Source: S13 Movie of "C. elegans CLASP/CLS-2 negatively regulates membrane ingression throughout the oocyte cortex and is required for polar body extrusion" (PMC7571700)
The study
The authors use live imaging of C. elegans oocytes to ask how the meiotic spindle relates to the contractile ring that pinches off a polar body. They compare controls with oocytes lacking one of three spindle assembly proteins: CLS-2 (a CLASP, a family that promotes microtubule stability), KLP-18 (kinesin-12) or MEI-1 (katanin).

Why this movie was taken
It is one of two example movies of the cls-2(or1948) mutant (a putative null allele) in the contractile ring series, which also covers control, klp-18(RNAi) and mei-1(RNAi) oocytes. It shows one oocyte in meiosis I, filmed ex utero by spinning disk confocal. Green is NMY-2::GFP, non-muscle myosin II, a contractile ring component; magenta is mCherry::H2B, histone marking chromosomes. Z-stacks (1 µm spacing) were projected in 3D and rotated to look down on the site of ring assembly. Left panel: both colours; right panel: green alone. Methods give one stack every 10 s; the file has 28 frames, so probably about 4.5 min. No clock or scale bar is visible in the frames supplied.

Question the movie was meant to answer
How is myosin arranged around the oocyte chromosomes in a cls-2 mutant during meiosis I, and how does that arrangement change over time?

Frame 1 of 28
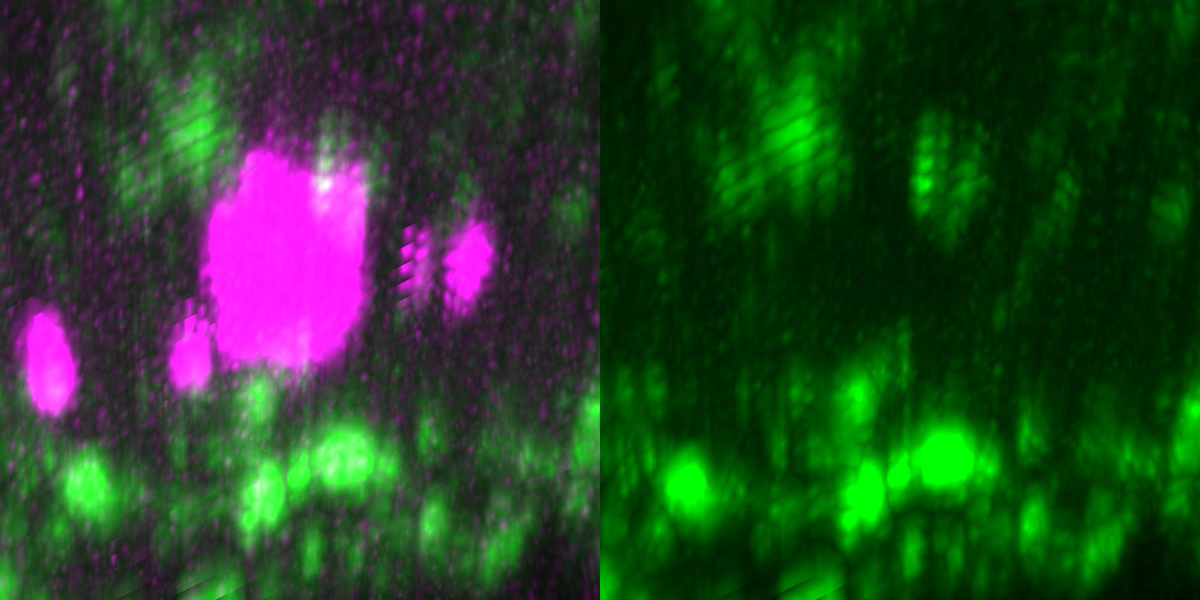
The C. elegans oocyte must shed half its chromosomes into a tiny polar body while keeping nearly all its cytoplasm. Normally, a centrosome-free spindle sits end-on against the cortex, and at anaphase RhoA signalling drives cortical actin and myosin II to contract. Myosin patches gather into a ring over the outer spindle pole; the ring then ingresses past one chromosome set and closes between the two. The spindle is thought to help position this ring. Losing CLS-2, which stabilises microtubules, tests whether a ring can still form and hold its shape when spindle assembly is compromised.

Here the mutant's chromosomes are not in two separated sets: H2B marks one large, saturated mass and a few smaller bodies apart from it, probably bivalents that were never gathered in by a functional spindle. The oocyte has already recruited NMY-2 into cortical patches, so contractility has probably begun, but the myosin has not linked into a ring. The brightest foci cluster along one flank of the main mass, two of them joined by a smaller focus, while only weaker patches lie on the opposite flank and the remaining sides are largely bare. This could be an early ring or unorganised cortical foci; a single projection, with depth collapsed, cannot distinguish them.

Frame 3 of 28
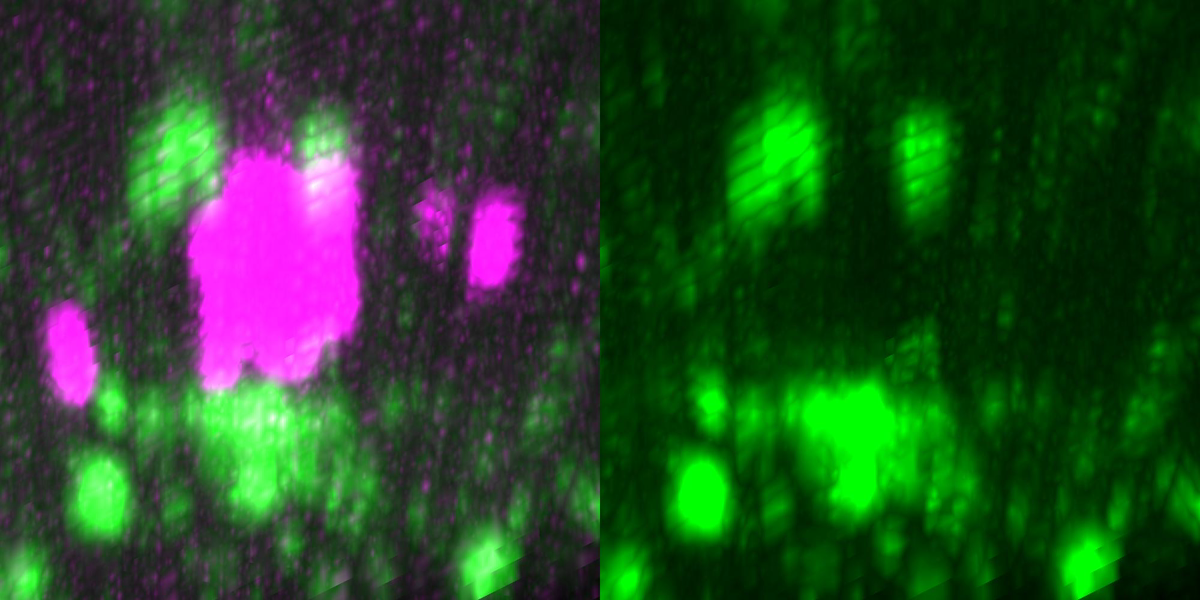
The oocyte's cortical myosin is drawing together into fewer, larger patches around the chromosomes within roughly 20 s. On the flank that was already richest, the small NMY-2 focus nearest the main mass enlarged first. The joined pair farther out then gave way to one broad patch abutting the chromatin. On the opposite flank, both weaker patches became brighter and more compact, so myosin now brackets the mass on two sides, while the other two remain largely bare. This favours an assembling but discontinuous ring over scattered foci, though another bright patch farther out could be ordinary cortical contractility.

Patches probably coalesce because actomyosin contraction pulls neighbours together through cortical flow, with local recruitment adding to the brightening; the projection cannot separate these. The small chromatin body beside the main mass now merges with its outline, either by joining it or by overlapping it in depth. The other outlying bodies remain separate, consistent with chromosomes not being held together by an intact spindle.

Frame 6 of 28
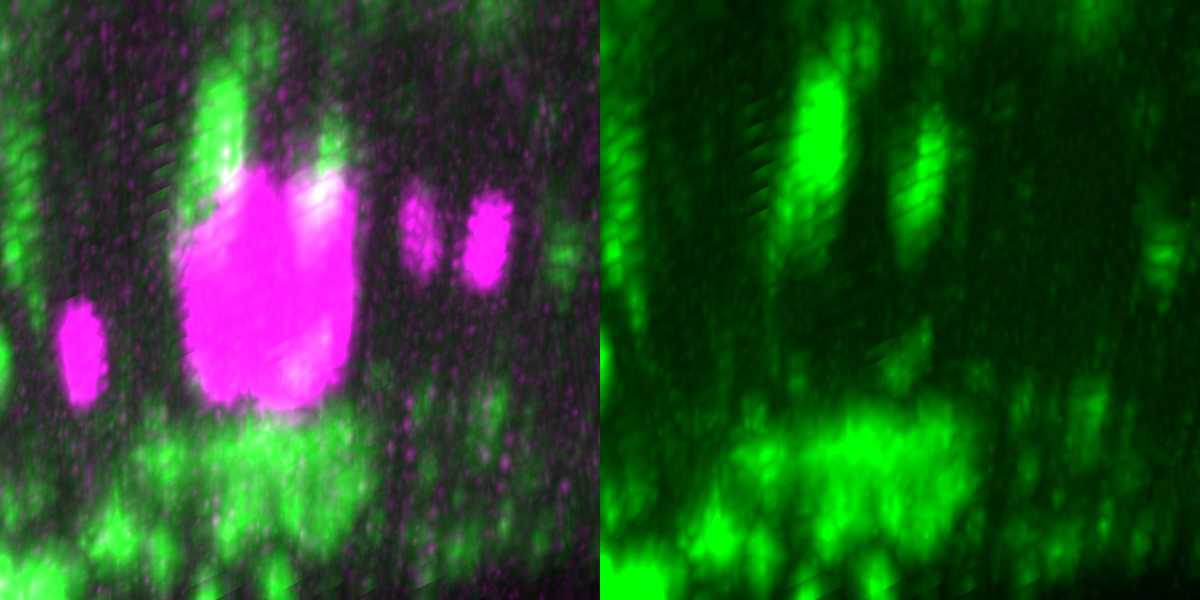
The oocyte keeps reshaping its myosin around the chromosomes, but has not closed it into a ring. Over about 30 s, the compact NMY-2 patch on the richest flank spreads into a broad, more even band along that edge of the main mass. On the opposite flank, the larger patch narrows, lengthens and shifts toward its neighbour, so the gap between them shrinks; some lengthening may reflect poorer resolution in depth. The outlying chromosomes barely move, so this is more than whole-oocyte drift. The other two sides still carry little myosin.

Two bright foci farther out fade, one of them breaking into pieces, while the patches bordering the chromatin persist. That fits pulsed cortical contractility away from the chromosomes and more sustained myosin recruitment near them, probably through local RhoA activity, although new signal also appears at a distance. The spreading band could reflect redistribution by cortical flow or new recruitment. The separate chromosomes remain ungathered.

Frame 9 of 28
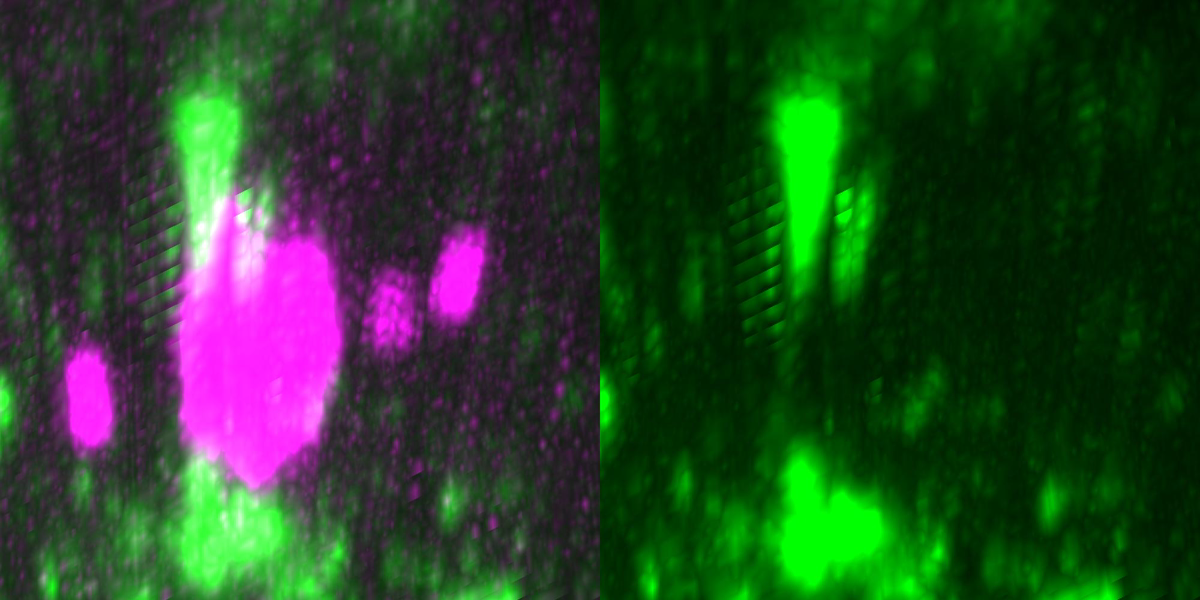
The oocyte is concentrating its myosin into tighter masses at two ends of the chromosomes, rather than extending it into a continuous ring. On the richest flank, the NMY-2 band brightens and joins neighbouring material over about 20 s, then shortens abruptly into a compact patch with a prong toward the chromatin. The shortening falls in the same 10 s as a sideways jump shared by chromosomes and myosin, and most of the band's signal survives it, so contraction and a change in the oocyte's tilt may both contribute. On the opposite flank, the two patches roughly halve the gap between them; the larger one brightens while the smaller does not. The third side keeps only a faint focus and the fourth stays almost bare.

The main chromosome mass lengthens by about 15% and narrows by about 8% between the patches, tapering at both ends, and the outlying chromosomes on either side move somewhat closer together beyond the shared jump. Myosin-driven convergence of the cortex could pull these structures inward from the sides, though tilt would look similar. The two myosin-rich flanks do not approach each other, so this is local contraction, not ring closure. Most peripheral foci fade, supporting more sustained myosin near chromatin.

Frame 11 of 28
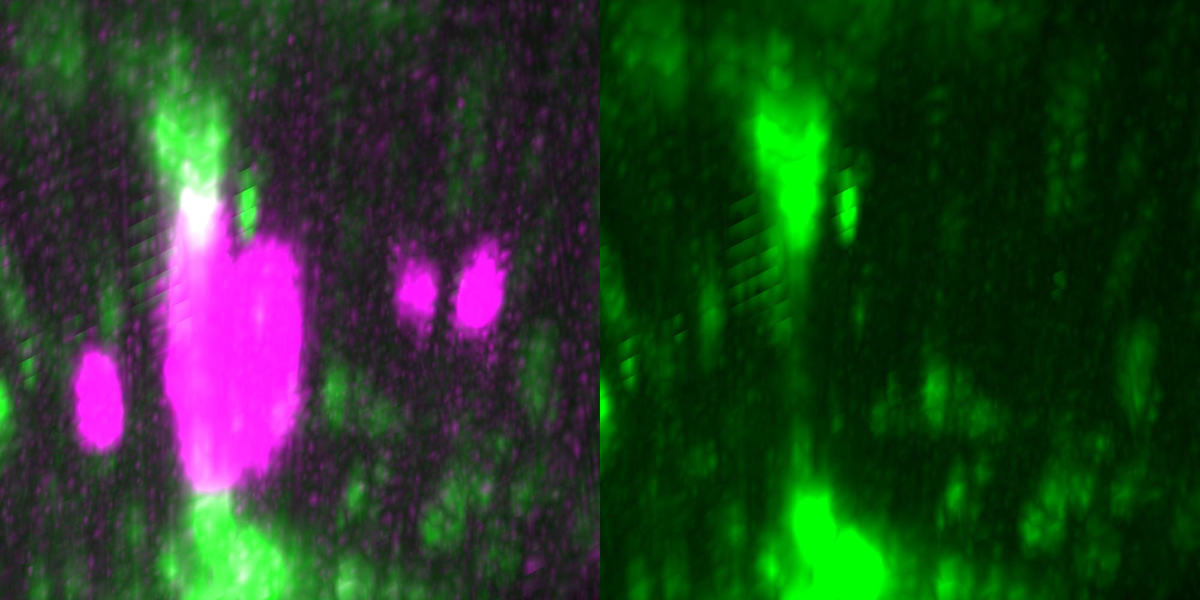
The oocyte keeps its strongest myosin at two ends of the chromosomes, but a faint NMY-2 strand, barely visible earlier, now runs between them along one side of the main mass. This could be a thin cortical link or one edge of a narrow, collapsed ring; depth overlap in the projection could also produce it. On the flank with two patches, the larger becomes notched and its inward tail recedes, while the smaller shrinks to a compact focus. The opposite patch spreads obliquely and now runs out of the imaged field, so a drop in its visible signal need not mean lost myosin. The two flanks still do not approach each other.

The main chromosome mass narrows by a further 13% or so without shortening, probably through lateral squeezing or a change in tilt. It also shifts away from the two outlying chromosomes on one side while they move the other way, widening the gap, so the earlier convergence of outliers was not sustained and cannot support steady inward pulling. Weak foci strengthen in the bare region between those chromosomes and the patch that runs out of the field, consistent with continuing pulsed recruitment rather than a completed ring.

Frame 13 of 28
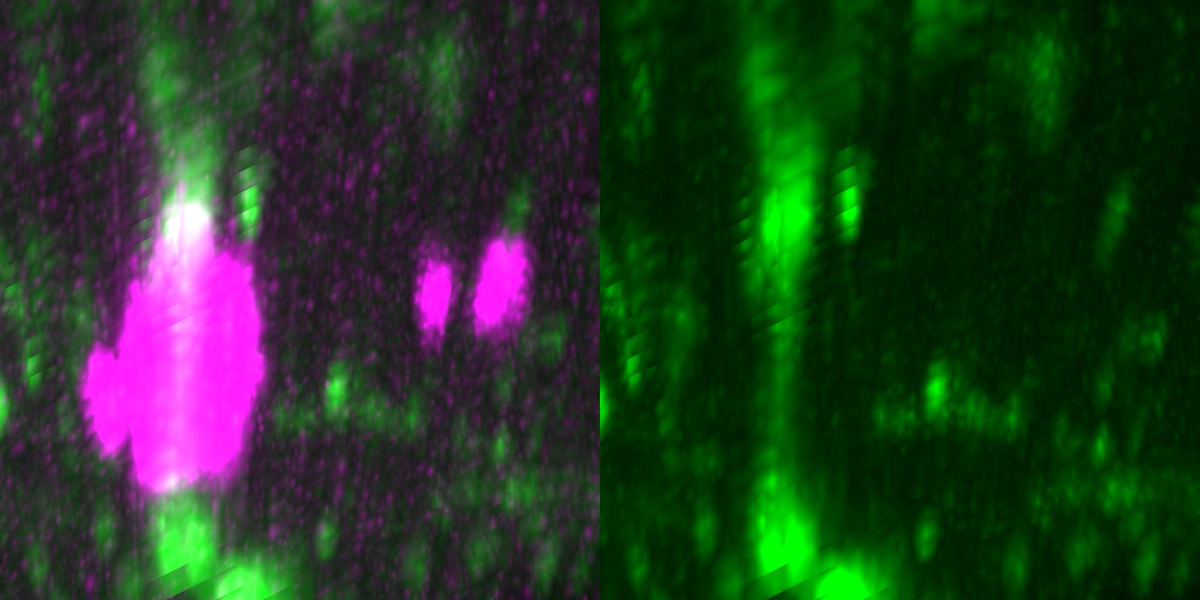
The oocyte is linking its two myosin-rich ends: over about 20 s the faint NMY-2 strand brightens in step and becomes nearly continuous, making a chance depth overlap less likely. It still forms a line rather than an open loop, so it may be a cortical cable or a collapsed ring. On the two-patch flank, the outer myosin dims while the brightest part ends up closer to the chromatin; the opposite patch divides into two lobes, one in line with the strand. Cortical flow along the strand could supply it, though local recruitment and turnover would look similar.

The main chromosome mass shifts sideways while nearby myosin foci stay put, so it is not just carried by whole-oocyte drift. The strand now projects across its middle, and the lone outlier meets its edge, by contact or overlap. The paired outliers move farther away. The chromosomes therefore do not move as a unit, consistent with weak spindle linkage. Weak foci persist in a row between them, without completing a ring.

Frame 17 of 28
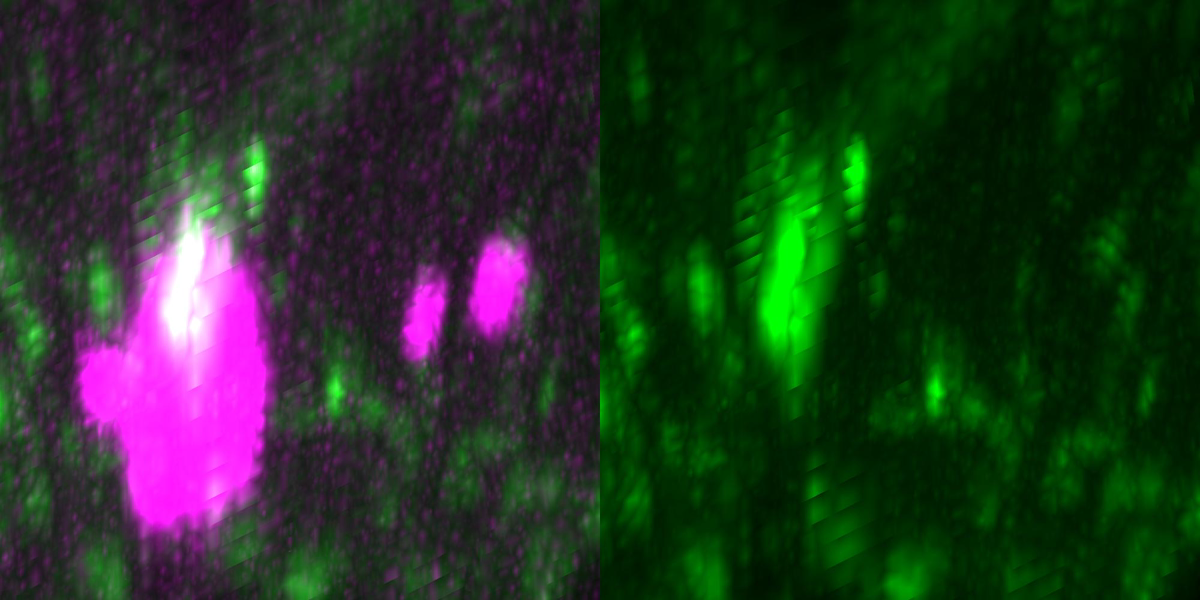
The oocyte loses its two-ended myosin arrangement and gathers most of the remaining bright NMY-2 at one end of the main chromosome mass. At first both myosin ends draw inward along the strand, which becomes continuous as the lobed patch splits into a fork. That patch then fades; within about 10 s the strand also largely disappears, while the opposite myosin brightens and shifts over the chromatin as a compact, longitudinally split bar. The link therefore did not mature into a visible open ring.

This could reflect lopsided contraction, with myosin flowing along the strand, or detachment and disassembly at the weaker end with recruitment at the other. Some of the lost signal may also have left the projected volume. The main mass slides as a whole, by roughly a tenth of its length, toward the end losing myosin, and stretches only briefly. It is therefore not simply hauled toward the surviving myosin; local constraint may have relaxed, though tilt could contribute. The outlying chromosomes move little and remain ungathered, so the myosin rearrangement has not drawn the scattered chromosomes together.

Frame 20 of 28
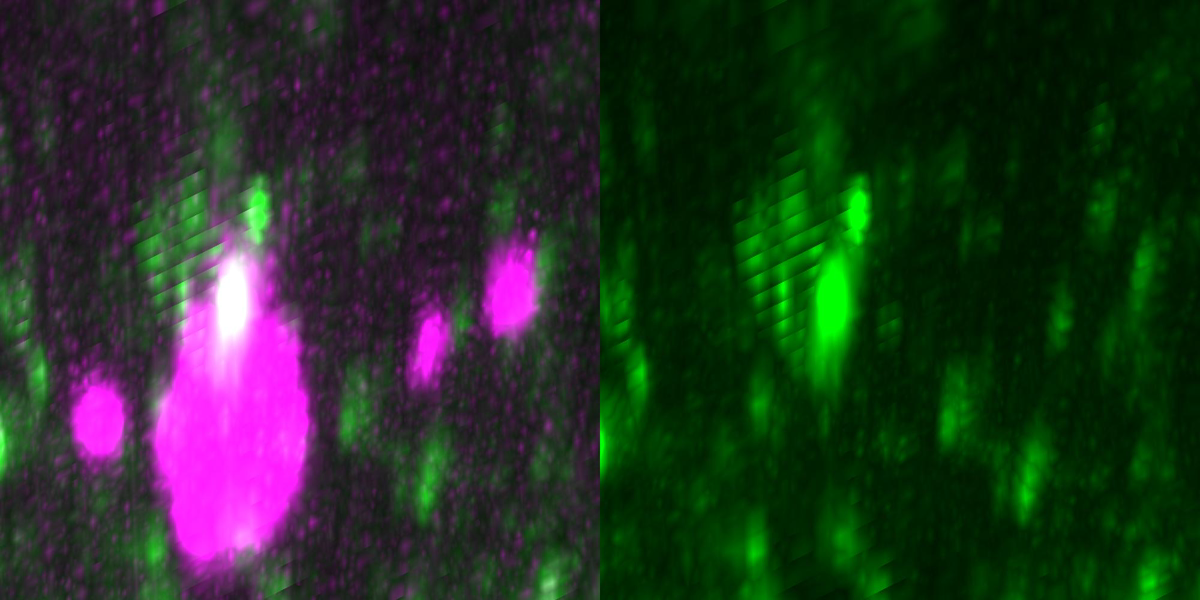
The oocyte condenses its remaining strong myosin further at one end of the main chromosome mass and does not rebuild the lost opposite end or the strand. Over about 30 s the split NMY-2 bar becomes one shorter, tapered focus. It shifts sideways with the chromatin while the small neighbouring focus barely moves sideways, so the two now almost touch. This fits continued local contraction, possibly a small collapsed ring, but no opening is visible. Early in the interval a second strong NMY-2 patch, about two-thirds the size of the bar, appears beyond it on the side away from the chromatin and is mostly gone 10 s later. Such a brief burst suggests a cortical pulse, or myosin passing through the imaged volume, rather than a lasting addition to the focus.

The main mass keeps about the same breadth over most of its length, narrowing modestly at the shoulder beside the focus. Myosin may be squeezing that shoulder, though a change in tilt could look similar. The lone outlier separates from the main mass within about 10 to 20 s, so their earlier apparent contact was overlap or a weak association. The paired outliers stay apart, again arguing against a spindle binding the chromosomes together. Weak peripheral foci keep appearing and fading, consistent with continuing cortical pulses.

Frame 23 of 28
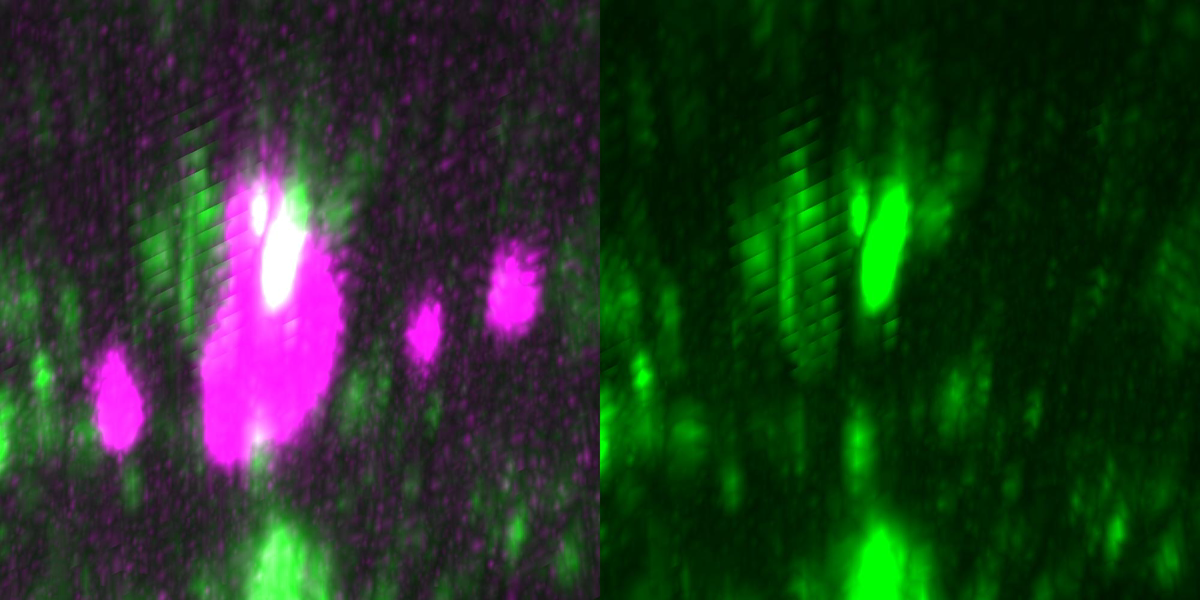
The oocyte's main chromosome mass slides toward and past the persistent myosin focus, while strong NMY-2 returns on the opposite side. Over about 30 s the mass's far edge recedes by nearly a third of its length and its tapered end advances by about a fifth, so it mostly travels and shortens only slightly. The outlying chromosomes shift much less, so whole-oocyte drift cannot explain this. The focus brightens and moves with the chromatin until it lies alongside its small, nearly stationary neighbour, with a narrow gap between them. They could be two walls of a small, collapsed ring, but no closed loop is visible. Local contraction may draw the chromatin in, but because the tip passes the focus instead of stopping at it, cortical flow carrying both, tilt or movement in depth would fit as well.

On the opposite side, a broad NMY-2 patch brightens within about 10 s, and a smaller focus then condenses between it and the chromatin. The new patch sits away from the mass. Because it rises at the field's edge, fresh recruitment and inward cortical flow both remain possible. Two-sided myosin thus recurs without a stable ring.

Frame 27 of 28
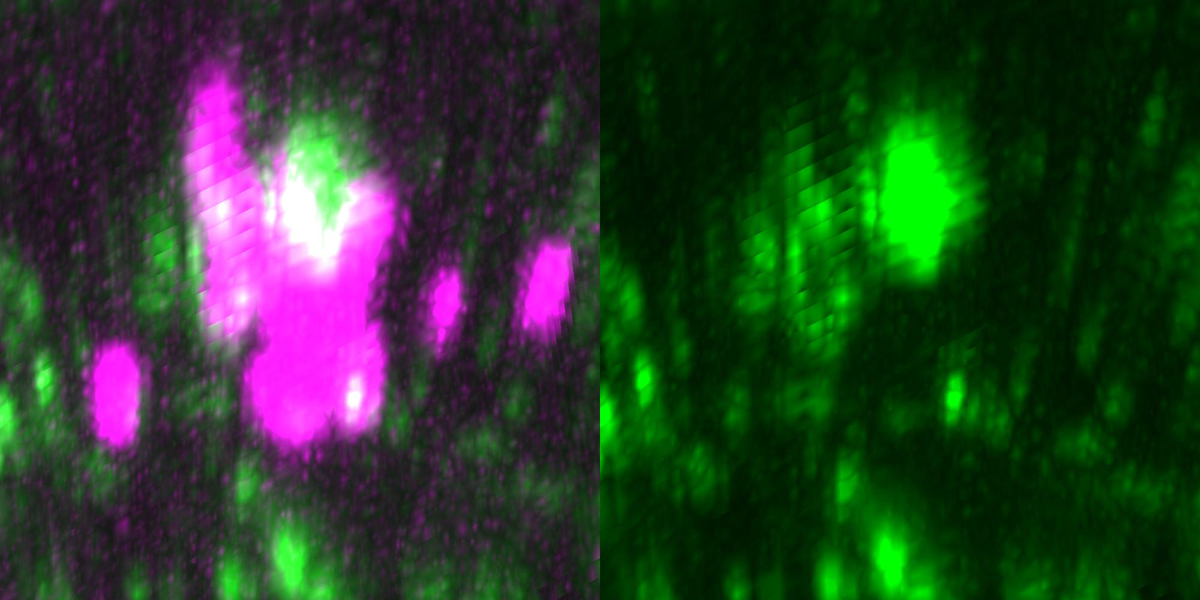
The oocyte consolidates its persistent myosin into one solid mass while the main chromosome mass splits apart beside it. Within about 10 s the NMY-2 focus and its small neighbour become a single wedge, which then rounds up and roughly doubles in signal by the end of the interval, probably through continued recruitment or cortical inflow. No opening appears, so the "two walls of a small ring" idea gains no support, although a closing ring could look similar. A weaker, broad NMY-2 patch persists on the other side of the chromatin, crossed by rendering streaks.

In the same first 10 s a long chromatin lobe extends past the myosin, so it lies between these two unequal accumulations. Over the next 30 s it draws apart along one side until only a narrow junction or overlap remains, and the rest of the mass notches around the myosin and develops a waist. Wedging by contracting cortex or lobes rotating into view could each explain this; the chromatin's visible area grows by about half, which favours spreading or rotation. Orderly anaphase is unlikely, because chromosomes fail to separate in cls-2 null oocytes (PMC10569601). The split is uneven, and the outlying chromosomes are not drawn in.

On the opposite side, the returned patch weakens and ends as smaller foci while its inner focus disappears, so two-sided myosin was again transient.

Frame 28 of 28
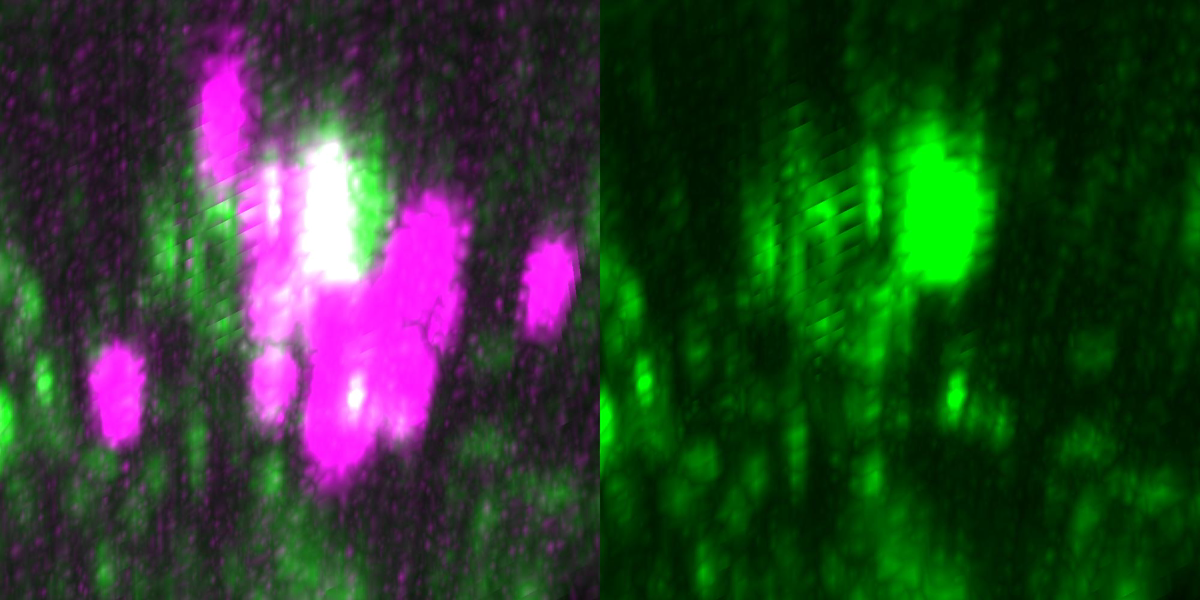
The oocyte ends the movie with its strongest myosin in one compact mass and its chromosomes coming further apart. In about 10 s the long chromatin lobe breaks into an outer body, a paler middle piece and a rounded inner body, while the main mass broadens into lobes on the other side of the myosin. The main mass slides across a small stationary NMY-2 focus, and both outermost chromosomes hold position, so the chromatin moves relative to the cortex. It now meets or overlaps the nearer of the paired outliers, with a faint seam suggesting they have not fused. Weak spindle linkage or pushing by contracting cortex could explain this; rotation in depth could exaggerate it.

The NMY-2 mass shifts slightly the same way, grows by about a quarter and stays solid, while the opposite focus disperses. Chromatin now flanks it on two sides, so it sits in an uneven cleft. Across the movie, myosin gathered near chromosomes, bridged them briefly and collapsed into one mass, never showing a stable open ring. Whether a polar body forms remains unseen.

